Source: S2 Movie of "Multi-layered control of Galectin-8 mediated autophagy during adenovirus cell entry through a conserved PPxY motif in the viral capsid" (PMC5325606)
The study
The authors infect cultured human cells with adenovirus vectors that are either wild type (WT) or mutated in a short motif of the internal capsid protein VI. They ask how incoming particles interact with the cell's autophagy machinery during entry and on the way to the nucleus.

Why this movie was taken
It is a live-imaging companion to the experiments on virus transport inside the cell. U2OS cells stably expressing LC3-GFP (green; LC3 is a cytoplasmic protein that becomes attached to autophagosome membranes) were infected with WT virus labelled with Alexa594 (red). Overlap of the two appears yellow. Single panel, spinning-disk confocal, x100 objective, stated rate 1 frame per second for each channel; the file has 212 frames and the printed clock runs from 0 to 105 sec. Time since infection is not given, and no scale bar is seen in the frames supplied. An arrow in the first frame marks one particle to follow.

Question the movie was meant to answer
How do individual virus particles behave over time, in position and in relation to the LC3 signal?

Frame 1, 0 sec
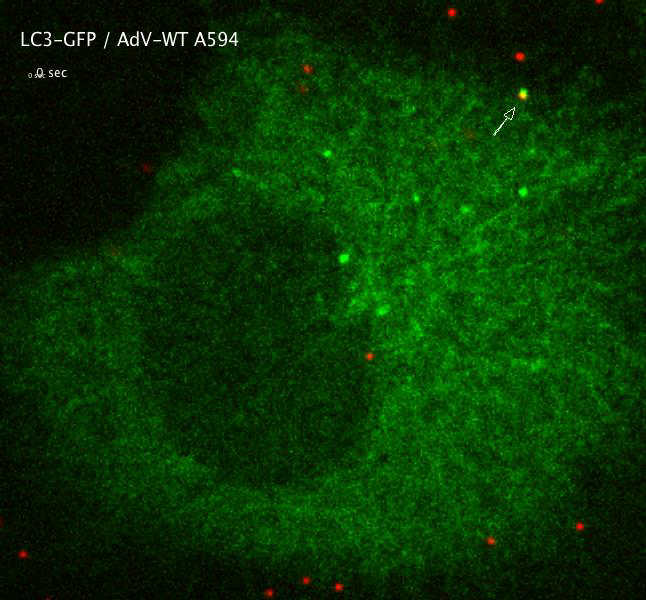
This U2OS cell is meeting incoming adenovirus, and the question is what each particle does once the autophagy machinery is nearby. In other work, adenovirus is taken up by endocytosis, partly uncoats and releases protein VI, which ruptures the endosome. The capsid can then reach the cytosol and travel along microtubules, mainly by dynein, to the nucleus. Damaged endosomes attract autophagy factors, and LC3 becomes lipid-linked to the membranes forming around them, so the virus must leave before it is enclosed and sent for degradation [PMC9342788].

At the start, most LC3-GFP is spread through the cytoplasm, as expected for a largely unconjugated pool, and the nucleus is dimmer. A few compact LC3 puncta without virus signal, some beside the nucleus, are probably autophagosomes from basal turnover. Most Alexa594 particles lie at the cell's margin or beyond it and carry no LC3; one sits at the nuclear edge, also without LC3. The arrowed particle, near the cell periphery, overlaps an LC3 punctum, which fits virus at a ruptured, LC3-marked endosome, although rupture itself is not labelled. The LC3 is displaced by less than half a particle diameter, but LC3-marked virus in the study's companion movie of another cell shows the same displacement in the same direction, so it is probably a fixed shift between the channels and not a one-sided membrane patch. One frame cannot distinguish attachment from chance proximity; shared movement would.

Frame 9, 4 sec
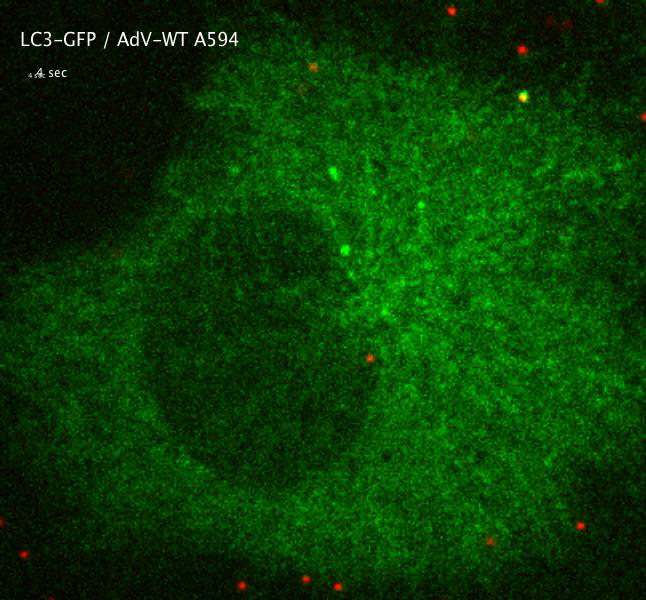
The arrowed virus and its LC3-marked compartment stay paired but hardly move, so the complex is probably tethered or between transport runs. Their overlap persists throughout these 4 seconds, while a virus-free LC3 punctum above the nucleus drifts inward by about three of its own diameters, mostly in the first 2 seconds, and then slows. That persistence makes a chance passing encounter less likely, though without shared travel attachment remains unproven. The LC3 signal neither spreads nor is lost, so there is no sign yet of enclosure or escape.

The inward drift of that punctum fits dynein-driven autophagosome transport with its usual stop-and-go. Another LC3 punctum, in the outer cytoplasm, fades within about a second, probably leaving the focal plane.

LC3-negative viruses behave differently from one another. One just outside the arrowed particle wanders and returns, another near the opposite margin jumps once and then stays put, and most others hold still. These movements fit surface-bound or loosely confined virus better than directed transport. The particle at the nuclear edge stays there, perhaps docked.

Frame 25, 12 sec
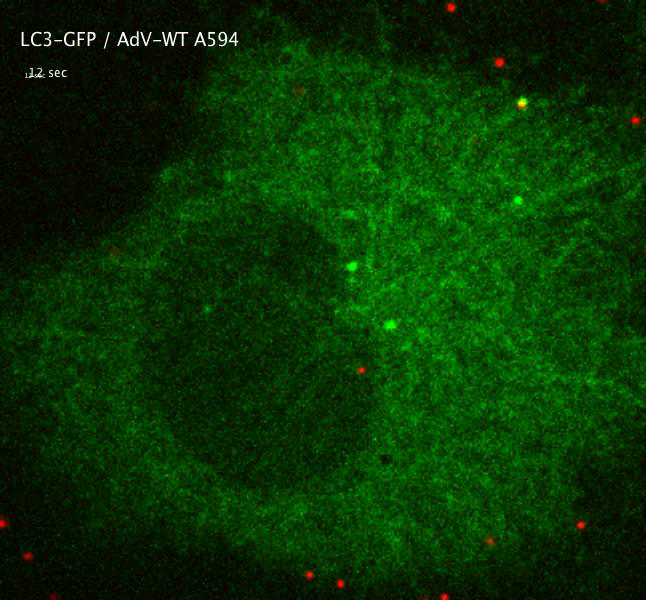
The arrowed virus and its LC3-marked compartment creep inward together by about one particle diameter over these 8 seconds. This adds little evidence for attachment, because an LC3-negative virus farther along the same margin creeps inward at least as far, while viruses off the lower margin and the nucleus stay almost in place. The upper cell margin is therefore probably carrying bound or entering virus slowly inward, perhaps by actin retrograde flow or gentle retraction, and motor transport need not be involved. The pair probably remains tethered, with neither virus escape nor enclosure evident.

LC3-negative virus is moving too. One faint particle near the upper cell margin first shifts slowly, then runs deeper into the cytoplasm at about 8 to 9 seconds and fades from view, which fits a short microtubule-based run out of the focal plane. The virus just outside the arrowed one only wanders back and forth. The particle at the nuclear edge slides about two diameters, so my suggestion that it was docked now looks weaker.

Among virus-free puncta, the one above the nucleus pauses, sprints toward another beside the nucleus, then disappears; fusion and loss of focus cannot be distinguished.

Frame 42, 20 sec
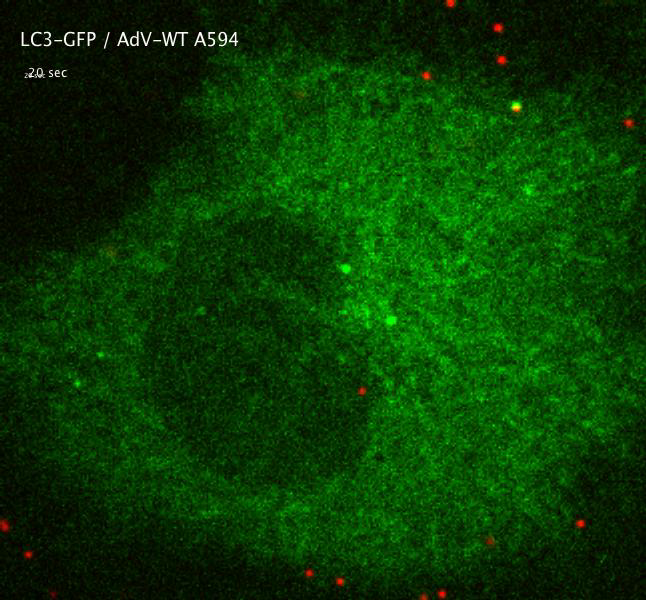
The arrowed virus and its LC3-marked compartment remain paired for another 8 seconds, so the virus has neither escaped nor been visibly enclosed. The pair creeps inward by about one particle diameter, and an LC3-negative virus farther along the same margin shifts as much again. This drift is therefore shared by the margin, probably local cortical or cytoplasmic flow, and it adds less support for physical attachment than the long-lasting overlap does.

A faint LC3-negative particle near the upper margin brightens as it moves outward between about 13 and 16 seconds, then stops at the edge. This could be a brief kinesin-driven run or movement along the cell surface into focus. The nuclear-edge virus jumps along the edge within the first second or two, then nearly pauses, again arguing against stable docking.

Two virus-free LC3 puncta become clear on the far side of the nucleus, probably autophagosomes entering focus rather than new ones forming.

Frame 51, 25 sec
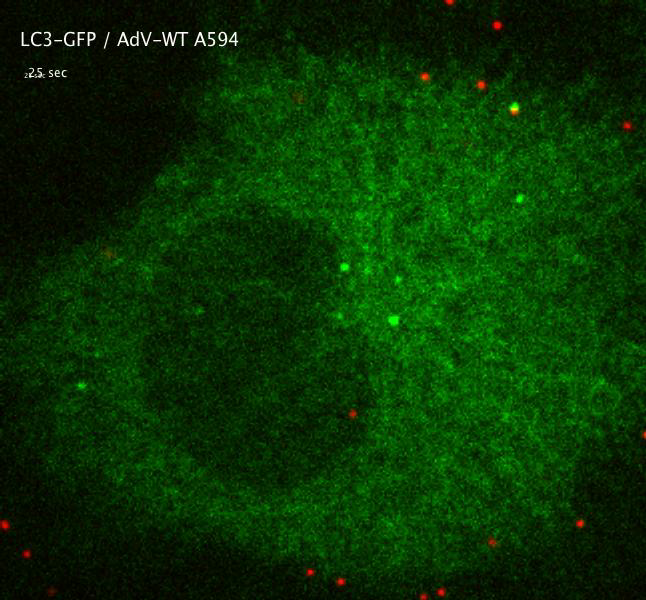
The virus's surroundings are more mobile than the arrowed virus itself, which stays paired with LC3 and nearly still. LC3 remains on its outward side with no escape or enclosure visible, and its slight inward drift again resembles that of LC3-negative neighbours.

The virus just outside this pair jumps about three particle diameters to the cell margin between about 21 and 22 seconds, then slows sharply. It gains no LC3, so release and recapture at the cell surface is possible, as is a brief intracellular run. My description of it as only wandering now needs revising. The nuclear-edge virus slides a similar distance along the nucleus, mostly from 21 to 23 seconds, then pauses. This stop-and-go motion suits intermittent microtubule transport better than stable pore docking.

A virus-free LC3 punctum appears at about 23 seconds and runs toward the perinuclear puncta, fastest after 24 seconds, as expected for a dynein-driven autophagosome. The cell can therefore move LC3-marked compartments inward while the virus-associated one hardly travels.

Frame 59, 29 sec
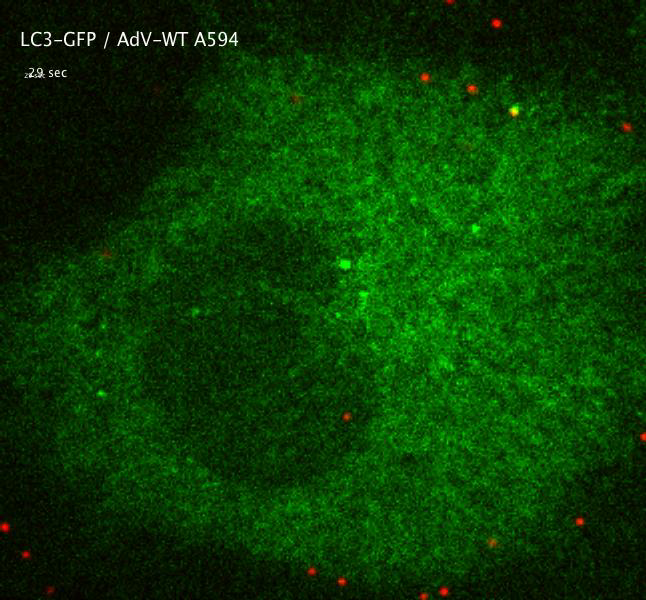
The cell keeps moving free LC3-marked compartments in short bursts, while the virus-associated one stays at the periphery. The inward-running punctum covers much of its path in the first half second, then nearly stalls by about 27 seconds. A fainter perinuclear punctum darts toward the nucleus at about 26 seconds and pauses, and one on the far side steps nuclearward shortly afterward. Such run-and-pause motion suits dynein engaging intermittently. The brightest perinuclear punctum instead shifts outward, dims from about 27 seconds and is lost, probably leaving focus rather than being degraded this quickly.

The arrowed virus hardly travels and remains paired with LC3. Their overlap looks greater at 29 seconds, but a small rotation or timing between channels could explain one frame, so it is not evidence of enclosure.

The LC3-negative virus beside it moves about one diameter along the margin, away from the pair, in steps after 26 seconds, consistent with weakly confined surface motion. The nuclear-edge virus barely slides.

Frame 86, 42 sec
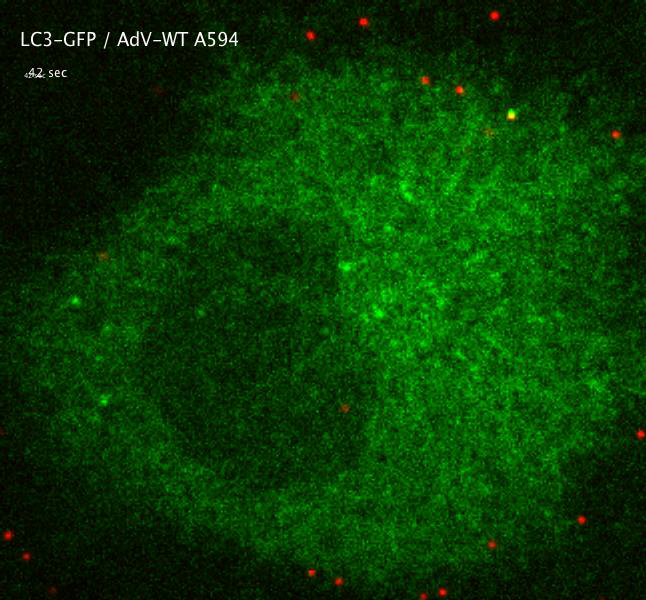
The virus-marked LC3 compartment is stably held at the periphery. Over 13 seconds the arrowed pair shifts about half a particle diameter, less than the LC3-negative viruses on either side, which creep 1 to 2 diameters. LC3 repeatedly returns to the outward side, so the fuller overlap at 29 seconds, seen again at 36, was fluctuation rather than enclosure. Neither escape nor transport has begun.

Virus-free LC3 compartments remain restless. The punctum that ran inward wavers, then is lost between 33 and 36 seconds. A bright one, clear by 33 seconds, shifts back and forth beside the nucleus, perhaps from opposing motors or loose tethering.

Two LC3-negative viruses appear near or beyond the upper margin between 38 and 40 seconds. One then moves about four diameters away from the cell; surface movement or virus in the medium seems likelier than exit from the cell. A faint virus becomes clearer just inside the arrowed pair at 42 seconds, probably entering focus. The nuclear-edge virus jitters and dims without clear progress.

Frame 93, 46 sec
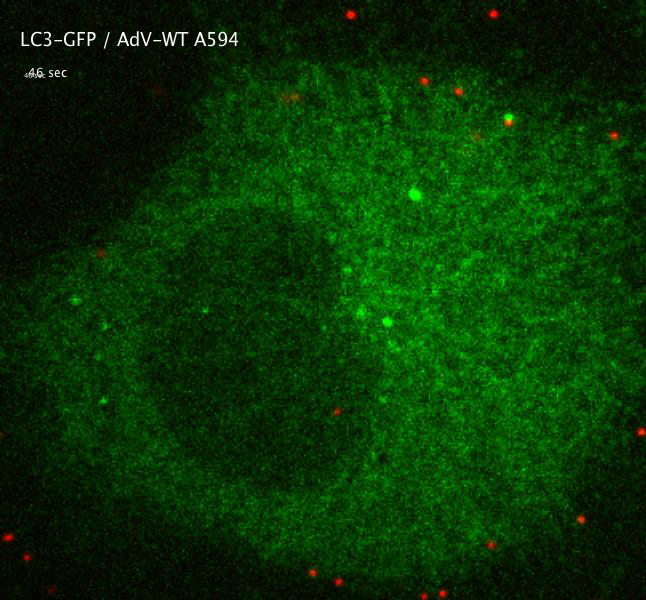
The arrowed virus and its LC3-marked compartment step inward together for the first time without the margin around them. The virus shifts about half a diameter at 43 to 44 seconds and again at 46, and LC3 follows the first step, while LC3-negative viruses on either side hold still. This small, private displacement is better evidence of attachment than the earlier shared creep, and could be a brief motor pull against a tether. At 46 seconds the two signals lie almost side by side, but the virus has only just stepped, so this could be a lag between channel exposures and is not yet escape.

A virus-free LC3 structure between this pair and the nucleus changes shape: elongated at 42 to 43 seconds, split into two or three small spots at 44 to 45, then one compact, bright punctum by 46. Neighbouring autophagosomes may have met or fused, but one irregular compartment rotating or entering focus would look similar. A perinuclear punctum shifts outward by about a diameter.

An LC3-negative virus beyond the upper margin moves about seven diameters onto the cell, wavering at 43 to 45 seconds, then advancing fast to lie beside a dimmer virus. Such hesitant approach fits movement along the cell surface better than steady motor transport; internalization is not shown. The nuclear-edge virus slides about one diameter.

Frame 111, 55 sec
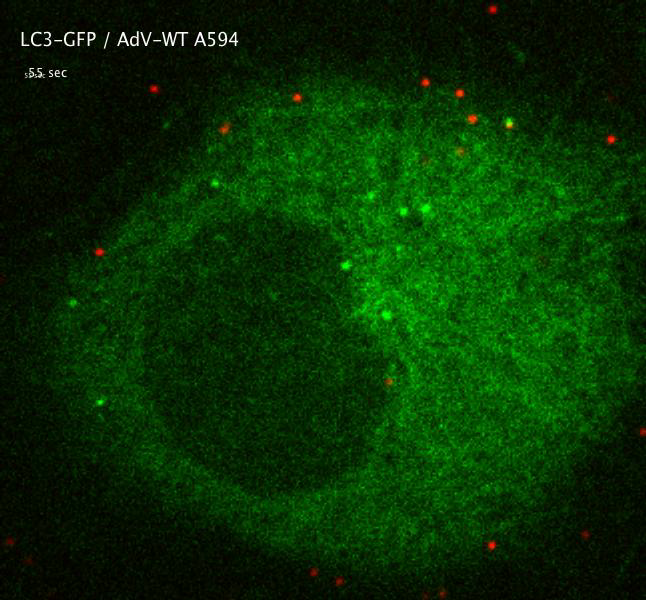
The cell still holds the arrowed virus and its LC3-marked compartment at the periphery. LC3 has caught up with the virus after the last inward step, and the overlap is as before, so the virus has not visibly escaped or been enclosed. A faint virus just inside the pair brightens and moves outward by about four diameters between 46 and 48 seconds, then stops beside the other margin viruses, so cytoplasmic or surface virus here can also move away from the nucleus.

The LC3 structure between this pair and the nucleus comes apart. It is elongated at 47 seconds, a small body leaves by 49 to 51, and the rest forms a doublet that separates after 52, leaving three puncta by 55. My suggestion of fusion at 46 seconds now looks weaker: several autophagosomes probably clustered or were briefly tethered, although fission is possible.

The LC3-negative nuclear-edge virus, which had come to lie within the nuclear outline, travels about seven to nine diameters back out to the nucleus's edge, fastest between 47 and 50 seconds. It then pauses, and advances again after 52. This is its clearest directed run, consistent with microtubule transport over or under the nucleus, and argues against docking.

From about 54 seconds the focal plane shifts, so viruses brightening along the upper-left margin and a new LC3 punctum there need not be new arrivals.

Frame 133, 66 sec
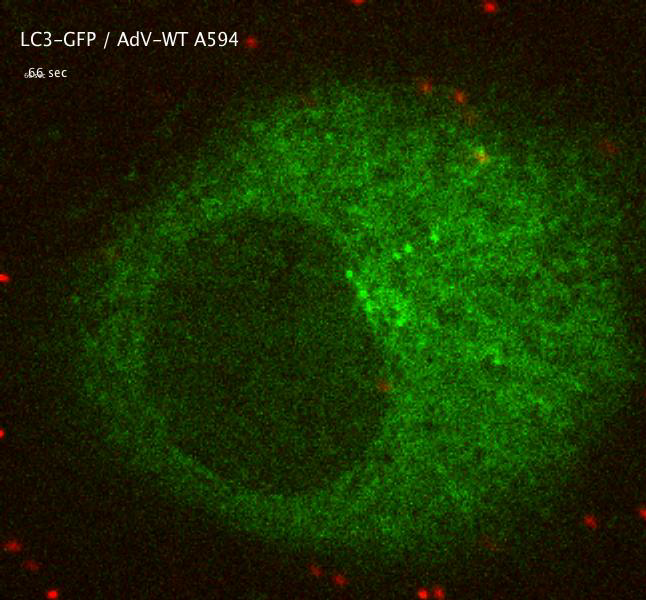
The arrowed virus and its LC3-marked compartment finally leave the periphery together, which is the strongest evidence so far that they are physically linked. They hold still until about 61 seconds, rush inward from 62, step back outward by nearly two diameters at 63, then go inward again to stop about seven diameters deeper by 65, while neighbouring margin viruses stay put. LC3 trails by one to two particle diameters at 62 and 64, but each time it lies between where the virus was one exposure earlier and where it is now, and the two overlap again when the virus slows. LC3 was therefore probably imaged just before virus and is moving with it, so the gap is no sign of emergence. The forward, back and forward path fits a motor-driven run after a tether gives way, probably dynein with brief opposition.

Some virus-free LC3 puncta also advance toward the nucleus, mostly between 55 and 57 seconds, then slow, consistent with intermittent transport. The LC3-negative virus at the nuclear edge only jitters. Another at the upper-left margin appears to move off the cell, suggesting it was loosely surface-bound. The margin viruses dim at 66 as focus shifts.

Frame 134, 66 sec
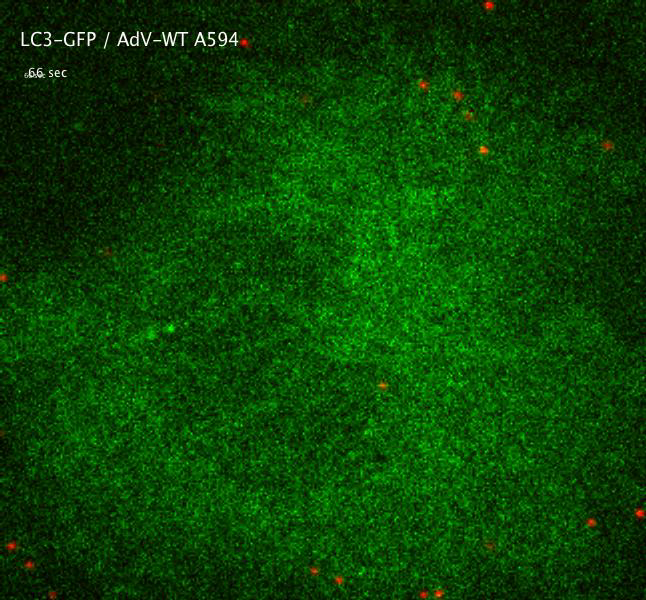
The cell has not visibly changed its behaviour here. Within one clock second the nuclear outline and the perinuclear LC3 puncta vanish together, far too fast for autophagosome turnover, because the focal plane has jumped. The new plane probably lies near the cell's base, since viruses lying off the cell stay visible and mostly sharpen. The nucleus no longer excludes LC3-GFP, and two virus-free LC3 puncta now show in its former area, probably autophagosomes already lying under or over it.

The arrowed virus is sharper and almost where it was, but its LC3 partner is no longer a distinct punctum. Some LC3 signal still overlaps the virus, though diffuse cytoplasmic LC3 could supply it, so neither release nor continued attachment can be read here.

The virus I placed at the nuclear edge is also sharp in this plane. Unless the channels were caught at different depths, it probably lies below or above the nucleus, so its apparent contact may be only projection.

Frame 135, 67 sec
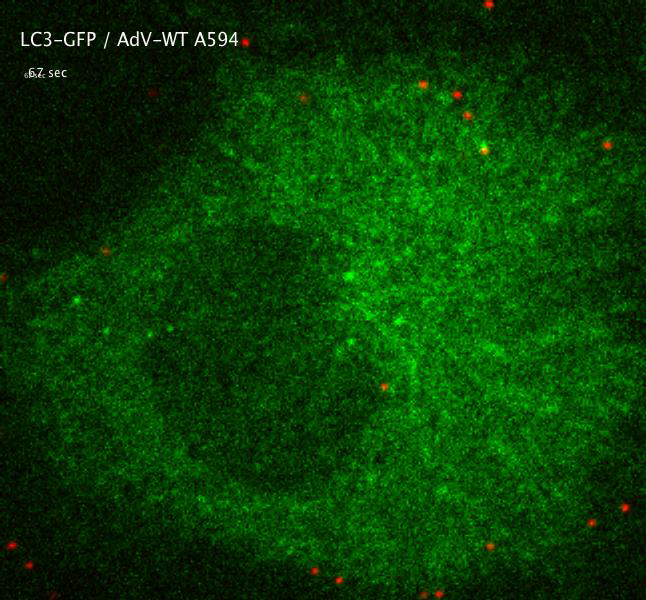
The arrowed virus has kept its LC3-marked compartment: as the focal plane returns, a distinct LC3 punctum reappears against it, again on the outward side and partly overlapping. Its loss at 66 seconds was therefore probably defocus, not release or LC3 removal, since a new LC3 coat would be unlikely to form within a second at the same place. The virus itself has barely moved, so the inward run has paused and neither escape nor enclosure is evident.

The nuclear outline and perinuclear LC3 puncta return together, as expected if they had only left focus. The two virus-free puncta I placed in the former nuclear area now lie near the nucleus's far edge, in almost the same positions.

The nuclear-edge virus is sharp here too, so my inference that it lies below or above the nucleus was too strong. An LC3-negative virus at the lower-right margin moves about two diameters toward the cell, while most others hold still.

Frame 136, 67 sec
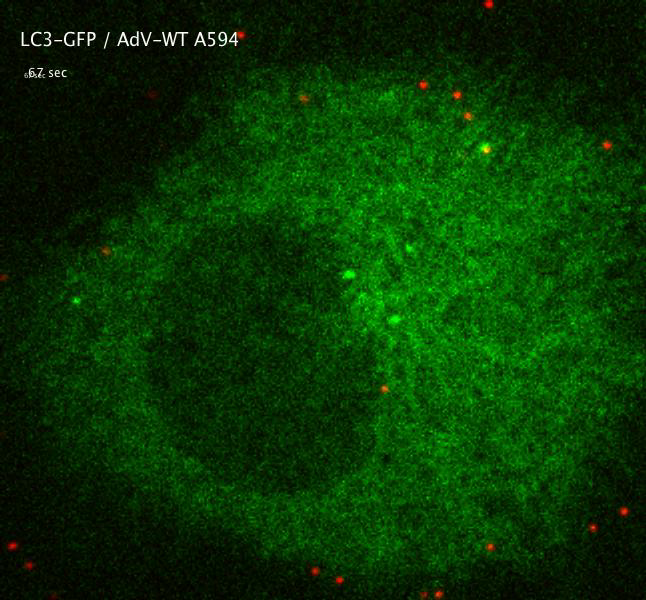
The arrowed virus and its LC3-marked compartment are still paired and have almost stopped. They shift by only about a quarter of a particle diameter and overlap more fully than a moment ago, but this is within their earlier fluctuation and shows neither enclosure nor escape. Their inward run therefore remains paused.

The other LC3 changes come mainly from the focal plane settling back to mid-cell, within the same clock second. The nuclear outline sharpens and the perinuclear puncta brighten, while the two puncta near the nucleus's far edge and another beside its near edge disappear together. The far-edge pair were thus probably autophagosomes lying below or above the nucleus, and none of these losses should be read as degradation.

An LC3-negative virus beyond the upper margin moves about one diameter away from the cell, consistent with loose surface binding or drift in the medium. The nuclear-edge virus hardly moves.

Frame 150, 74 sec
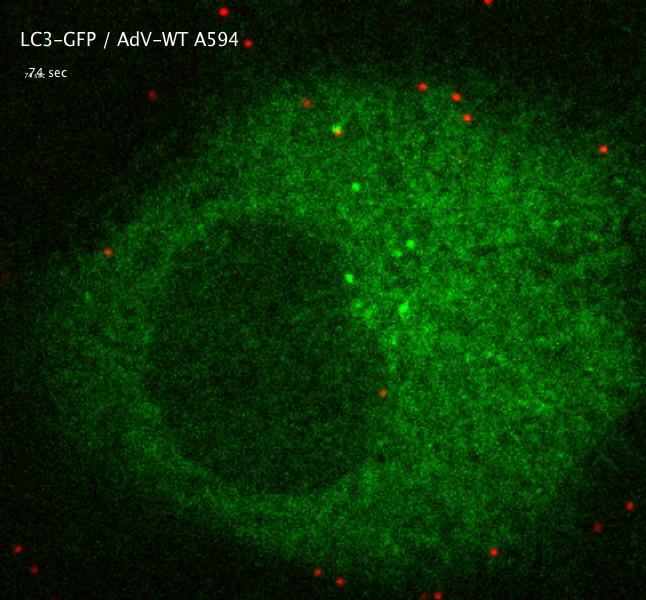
The virus and its LC3-marked compartment are carried together on their longest run yet, and the virus still has not escaped. At 68 seconds the pair starts outward toward the stationary margin viruses, passes among them, sweeps along the cell's edge and curves back inward to stop above the nucleus by 70 to 71. The virus can be followed at every step, and the authors' arrow marks it again where it stops. LC3 falls behind while the virus is fast, but it always lies along the stretch the virus has just covered and rejoins it as soon as it stops. That is what a shared run looks like when LC3 is exposed before virus, so the gap needs neither release nor a stretched compartment.

The path is about three quarters of the nucleus's width and takes about 2.5 seconds by the printed clock. If the nucleus is 15 to 20 µm across, which is my assumption, that is roughly 4.5 to 6 µm/s, faster than the 0.2 to 2 µm/s measured for directed adenovirus runs in other cells [PMC3185697]. The stated frame rate would halve it. A motor on microtubules remains the likeliest cause, but the speed is not calibrated. The outward start, the curved path and a step back of about two diameters after 72 weaken my dynein-only reading: kinesin may alternate, or the tracks may curve.

Virus-free LC3 compartments mostly jostle beside the nucleus, and the nuclear-edge virus hardly moves.

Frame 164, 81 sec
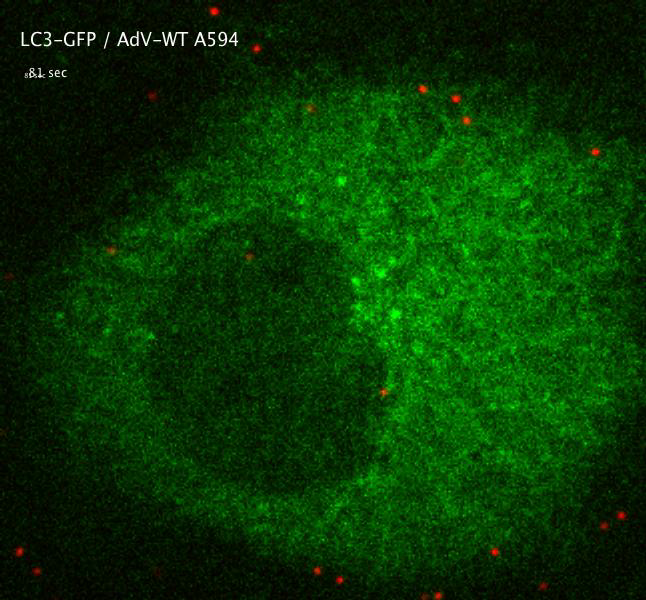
The virus makes a long run toward the nucleus and its LC3-marked compartment follows it, so this is not escape. The pair stays put until 78 seconds, with virus and LC3 strongly overlapped, then shifts about three to four particle diameters together by 79. From 80 the virus dashes in nearly equal strides across more than half a nuclear width in about 2 seconds, and by 81 it lies within the nuclear outline. A faint LC3 spot trails it by about two diameters, clearest as it crosses the nuclear edge and still visible against the dim nuclear area. The spot lies between the virus's previous and present positions, as on the earlier runs, which fits an earlier LC3 exposure. It is weaker than before, and the virus dims as well, so both are probably leaving focus as they pass over or under the nucleus; intact capsids are too large for its pores.

The nuclearward direction supports dynein more than the previous run did, although the motor is not labelled. Virus-free LC3 puncta also draw closer to the perinuclear cluster after 79 seconds, while the nuclear-edge virus barely moves.

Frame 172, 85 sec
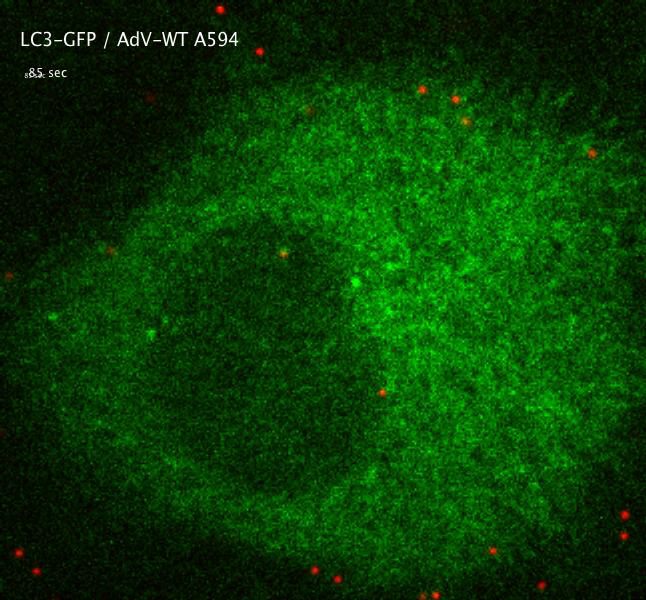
The virus brings its LC3-marked compartment with it to the nuclear area, then stalls. It slows briefly near 82 seconds, turns, and crosses the nuclear area sideways by about six particle diameters before stopping at 83 to 84. The faint LC3 spot stays just behind it at each step, and when the virus stops the two overlap within half a second and remain so through 85. Particle and LC3 can be followed without a break, and the authors' arrow marks the pair again here, so this is most simply the same complex that left the periphery and not a meeting with a second LC3 compartment.

The sideways leg heads toward the perinuclear LC3 cluster, perhaps near the microtubule-organizing centre, which would suit dynein transport over or under the nucleus. Most of that cluster fades while puncta at the nucleus's far edge sharpen, indicating a focal shift rather than autophagosome turnover. The nuclear-edge virus stays put, while one off the lower-right margin drifts about three diameters, probably loosely bound or in the medium.

